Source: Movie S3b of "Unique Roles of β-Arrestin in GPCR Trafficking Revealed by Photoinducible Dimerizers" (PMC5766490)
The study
The authors use the light-sensitive pair CRY and CIB to control when β-arrestin binds a membrane receptor, the β2-adrenergic receptor (ADRB2), in living cells without a ligand. Blue light makes CRY bind CIB; in the dark the pair separates. They study how this interaction affects receptor trafficking and regulatory proteins.

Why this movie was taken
It follows Mdm2, a protein that regulates ADRB2 endocytosis. HEK293 cells stably express ADRB2 fused to CIB and β-arrestin 2 fused to CRY (with a CLIP tag instead of mCherry), and were transfected with mCherry-Mdm2. Green is mCherry-Mdm2; the receptor and β-arrestin are not displayed. Single panel, confocal microscope, one image per minute for 60 min (clock printed in the frames). Blue light (440-nm laser) is given for the first 30 min, followed by 30 min without it. A companion movie has 60 min of light. Scale bar 10 µm.

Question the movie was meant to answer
Does the distribution of Mdm2 in the cell change during the light period and the following dark period, and if so, when and where?

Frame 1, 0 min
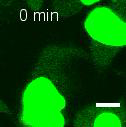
These HEK293 cells carry a light-operated version of the β-arrestin–receptor interaction. ADRB2-CIB sits in the membrane, and blue light makes β-arrestin 2-CRY bind it without an agonist. The reporter is mCherry-Mdm2, an E3 ubiquitin ligase that binds β-arrestin 2. In other work, Mdm2 is mostly nuclear, shuttling through its own import and export signals, and receptor activation moves some of it into the cytoplasm in an arrestin-dependent way [PMC11395016]; ubiquitinated arrestin then supports clathrin-dependent receptor endocytosis [PMC11989279]. The experiment asks whether forcing arrestin onto the receptor is enough to draw Mdm2 to the membrane or to endosomes, and whether darkness, which lets CRY and CIB separate, reverses this.

At the start of illumination, Mdm2 is concentrated in smooth-edged, rounded compartments, most likely nuclei; in the companion movie a similar compartment shows dark, nucleolus-like holes. The upper one is at least 16 µm across, a size the saturated display may exaggerate, and only an 11 µm-wide cap of the lower-right one is in view. The large lobed one may be two touching nuclei or an irregular one. The faint cytoplasmic Mdm2 is diffuse, with no membrane rim or puncta, so no recruitment is evident yet. Much dimmer neighbours probably express little mCherry-Mdm2. Because the nuclear signal is saturated, a modest nuclear loss would be hidden, making the cytoplasm and cell edge the more informative places to watch.

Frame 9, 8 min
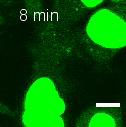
Mdm2 has begun to gather on small structures in the cytoplasm, within minutes of light onset. The signal is diffuse through about 3 min. An isolated spot appears at 4 min, a few more by 5 min, and by 7–8 min fine puncta are scattered through the faint cytoplasm between the large nuclei and beside the upper nucleus.

In other work CRY and CIB pair within a second and gather at a membrane within seconds [PMC10656424], and in this study's receptor–arrestin movie arrestin lines the membrane by about 2 min and shares puncta with the receptor within a few minutes more. The Mdm2 lag therefore suggests a slower step downstream. Light-bound arrestin is probably holding Mdm2 on receptor clusters or on endosomes carrying internalized receptor. Without the receptor channel here, arrestin clustering through CRY's own light-driven oligomerization cannot be excluded. No continuous membrane rim of Mdm2 precedes the puncta.

The nuclei remain saturated, so most Mdm2 may not have moved, and cytoplasmic Mdm2 could supply the spots. Much of the cytoplasm where puncta are densest only comes into view over the first 5 min, as cells spread or the section shifts, so onset there is hard to date. The wedge of cytoplasm below the upper nucleus is present from the start and is smooth until puncta show there at about 8 min, which argues for a real redistribution.

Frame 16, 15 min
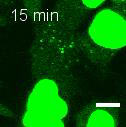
Mdm2 keeps accumulating on the cytoplasmic structures while the light is on. The fine specks of 8 min remain weak through about 10 min. From 11–12 min several are clearly brighter, and by 15 min a number of bright puncta, each roughly 1 µm, sit in a loose group in the cytoplasm between the large nuclei, the brightest nearly touching. Their arrangement changes from minute to minute, as expected of mobile carriers rather than fixed deposits.

This gradual build-up, with still no rim at the cell edge, fits arrestin holding Mdm2 on receptor-loaded endosomes that gather cargo and probably cluster or fuse. CRY-driven arrestin clustering remains possible.

A focus change now looks less likely to explain the puncta, since they strengthen over several frames while the diffuse cytoplasm stays similar. The lobed nucleus does deepen its notch, through reshaping or a slightly different section. Puncta are fewer beside the upper nucleus and not evident around the lower-right one, so the response varies between cells. The nuclei remain saturated.

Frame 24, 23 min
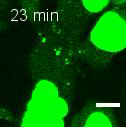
Mdm2 is still accumulating on the cytoplasmic structures, and more of it is now held in larger ones. The summed punctate signal in the main group roughly doubles between 15 and 23 min. The faintest puncta become fewer while bright ones increase, so the total number of puncta barely changes. Two close spots at the far side of the group, separate at 18–19 min, are replaced by one bright body at 20 min, and by 23 min this body and another near the centre of the group are each roughly 1.5 µm across, with small satellites. This fits receptor-carrying endosomes that load more arrestin-bound Mdm2 and also tether or fuse, though one image per minute cannot separate fusion from close clustering, and coalescing CRY-arrestin oligomers would look similar.

The puncta border a smooth, rounded, nearly punctum-free zone next to the lobed nucleus. Mdm2 there is no brighter than in ordinary cytoplasm and far dimmer than in the nuclei, so it is more likely part of the lobed nucleus's own cell, with the carriers gathered along its border, than another expressing cell's nucleus.

Faint spots also appear in the dim lower-left neighbour at 22–23 min, tentatively a later response there. No membrane rim forms, and nuclear saturation still hides any export.

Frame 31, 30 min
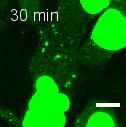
Mdm2 stays on the cytoplasmic structures to the end of the light period, but its net accumulation has levelled off: the summed punctate signal at 29–30 min is about what it was at 23 min. The two main bodies remain traceable. The central one swells to about 2 µm at 24–26 min and is back near 1.5 µm by 30 min, while smaller puncta around it keep appearing, pairing and fading. A nearby pair becomes a single spot by 24 min, brightens at 26 min and then fades step by step until it is barely visible at 30 min, probably by leaving the optical section or losing Mdm2. This looks more like exchange among mobile, probably endosomal, carriers than steady one-way coalescence, though arrestin clusters could also behave this way.

At 30 min a small group lies beside the lobed nucleus, where only one spot was visible at 28–29 min; one frame cannot show whether this is new recruitment. Spots persist in the lower-left neighbour, supporting the tentative response there, and a distinct spot shows at 29–30 min in the cytoplasm beside the lower-right nucleus, where none was evident earlier. Still no membrane rim forms.

This sets the baseline for darkness: in other work CRY–CIB separates over minutes [PMC10656424], so puncta that need this pairing should then fade.

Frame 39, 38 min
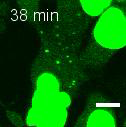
Mdm2 is leaving the cytoplasmic structures now that the light is off, gradually rather than at once. There is no immediate drop: at 31 min the puncta are more prominent than at 30 min. From about 33–35 min many of the smaller ones dim or disappear, the summed punctate signal is down to roughly half its 30-min value by 36 min, and by 38 min the remaining main bodies are smaller and weaker. The spots in the lower-left neighbour, visible through 35 min, are hard to find by 36–38 min, leaving diffuse signal.

This pace fits CRY-CIB separating over minutes, with a half-life near 5–6 min in other work [PMC10656424], releasing arrestin and its Mdm2 from receptor-bearing membranes. In the paper's own light-then-dark movie, arrestin puncta fade at a similar pace while receptor-bearing vesicles remain, so carriers probably persist here without their Mdm2. CRY oligomers dispersing in the dark would look similar. The slightly brighter diffuse cytoplasm could include released Mdm2, though a changed optical section may contribute.

Carriers still meet: two neighbouring bodies draw together at 31 min and appear as one by 33 min, although that one is no brighter than before, so the smaller may have faded rather than fused. The small group beside the lobed nucleus persists, so some complexes probably remain paired. Saturation still hides any nuclear return.

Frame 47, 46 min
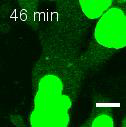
Mdm2 has now almost completely left the cytoplasmic structures, about 16 min into darkness, so its recruitment is largely reversible; about 5% of the punctate signal of 30 min remains in the main group. The smaller carriers lose it first: the group beside the lobed nucleus is an elongated spot at 39 min and is essentially gone by 41 min, and most fine puncta fade by 42–43 min. The two main bodies hold out longest. The far one dims at 42 min and then lingers as a weak spot, while the central one is still bright at 44 min but only a faint trace at 45–46 min. Larger bodies probably hold more arrestin complexes and allow rebinding, so they stay detectable longer.

This staggered loss fits CRY-CIB separation over minutes. Dispersing CRY-arrestin clusters would also fit if they are small: in other work small CRY2 aggregates dissolve within 10 min, but large ones made by strongly oligomerizing CRY2 variants last at least an hour in the dark [PMC5601944]. The last abrupt drop, within one minute, may be partly a focus change, since the nuclear outlines shift then too.

Mdm2 remains diffuse in the cytoplasm, with no rim. Its release does not show that receptor has left the endosomes, because receptor is not displayed; in the paper's receptor movie, vesicles still carry receptor at this stage of darkness. Nuclear saturation still hides where the released Mdm2 goes.

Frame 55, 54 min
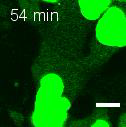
Mdm2 has returned to its diffuse, pre-light distribution in the main cytoplasm, so about 20 min of darkness is enough to undo its visible recruitment. The two last remnants are still detectable at 47 min and barely visible at 48–49 min; a trace of one lasts to 50 min, and neither can be found from 51 min on. Because no puncta reappear there through 54 min, even as the nuclei shift and change outline, real release now explains the loss better than a focus change. In other work CRY2-CIB pairs decay with a half-life of around 5–6 min [PMC10656424], so a tail of this length is expected if Mdm2 stays only while arrestin is held there.

One bright spot does appear in the very dim area beside the lobed nucleus at 49–51 min, dims sharply at 52 min, is lost at 53 min and is faint again at 54 min. Arising in darkness and apart from the responding cytoplasm, it is probably a vesicle or fragment drifting in and out of the section, not renewed recruitment. Another small spot near the nucleus entering view at the upper edge is equally unclear. The nuclei remain saturated, so nuclear return of Mdm2 is untested.

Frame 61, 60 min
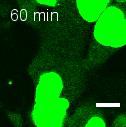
Mdm2 stays diffuse in the cytoplasm to the end of the dark period. No puncta return to the region that responded, and no rim forms at the cell edge, so recruitment was transient and its loss is stable for the last 9 min or so. The diffuse cytoplasmic signal keeps nearly its pre-light level, so bleaching does not explain the missing puncta. In the companion movie with continuous light, Mdm2 puncta are still present and bright at 60 min, so they do not simply fade with time. Mdm2 therefore probably needs continuing CRY-CIB pairing, or light-driven arrestin clustering, to stay on these structures.

The isolated spot beside the lobed nucleus is faint at 54–55 min, brightens at 56 min and persists to 60 min while drifting slowly away from that nucleus. It is probably a vesicle or debris moving in and out of focus; its timing in darkness still argues against light-driven recruitment.

The cells keep shifting slightly, and more diffuse cytoplasm comes into view around the lower-right nucleus. With the nuclei still saturated, the movie supports reversible cytoplasmic recruitment but leaves nuclear exchange, and the fate of the receptor in these cells, unresolved.

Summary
Blue light makes β-arrestin 2-CRY bind ADRB2-CIB without ligand, and mCherry-Mdm2 reports whether this ligase follows arrestin. At 0 min Mdm2 fills what are probably nuclei, with a faint, diffuse cytoplasmic pool. After a lag, the first cytoplasmic spot appears at 4 min, and scattered puncta are present by 7-8 min. They brighten from 11-12 min, and their summed signal roughly doubles between 15 and 23 min as two bodies of roughly 1.5 µm form; from there to 30 min net accumulation levels off while carriers exchange and move. These are probably endosomes on which receptor-bound arrestin holds Mdm2: in the paper's other movies arrestin gathers on receptor-bearing vesicles in light. Light-driven CRY-arrestin clusters could still contribute. In darkness Mdm2 persists briefly, leaves the smaller structures from about 33-35 min, is down to about half by 36 min and nearly gone from the larger ones by 46 min. No puncta remain in the responding cytoplasm from 51 min, and it stays diffuse to 60 min. The loss matches CRY2-CIB pairs, which in other work decay with a half-life of 5-6 min [PMC10656424], and matches the pace at which arrestin leaves its puncta in the paper's light-then-dark movie.

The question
Yes, Mdm2 distribution changes in the cytoplasm: it becomes punctate in light and diffuse again in darkness. The 0, 15 and 30 min frames show the gain, mainly in the cytoplasm between the large nuclei and more weakly in neighbours. The 46 and 60 min frames show the loss, which is complete in the main region from 51 min. No membrane rim appears at one image per minute. In the continuous-light companion movie puncta are still bright at 60 min, so darkness, not elapsed time, best explains the loss. The answer is clear for visible cytoplasmic recruitment and its reversal in these few cells, but partial overall: saturated nuclei hide export or return, and the receptor and arrestin are not displayed in the same cells.

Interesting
First, Mdm2 leaves while its carriers probably stay. In the paper's receptor movie, vesicles still carry receptor after arrestin has begun to disperse in the dark, so Mdm2 seems to follow arrestin rather than receptor. I am fairly sure of the matching pace and moderately sure of the inference, because they come from different cells. Imaging receptor, arrestin and Mdm2 together, with a cell line lacking the CIB fusion, would test it and separate endosomes from CRY clusters.

Second, Mdm2 leaves the larger bodies last. Denser arrestin could favour rebinding, or a bigger load could simply take longer to fall below detection. I am fairly sure of the order and unsure of the reason. Fitting decay rates against starting intensity, with arrestin and receptor imaged together, would test it; rebinding predicts slower rates.

Third, the response differs between cells: puncta appear later and fewer in the lower-left neighbour (from 22-23 min) and beside the lower-right nucleus (a spot from about 29 min). Arrestin or receptor levels, or the focal plane, could set this. I am moderately sure of the difference. Z-stacks with single-cell expression measurements, at unsaturated nuclear exposure, would test it.

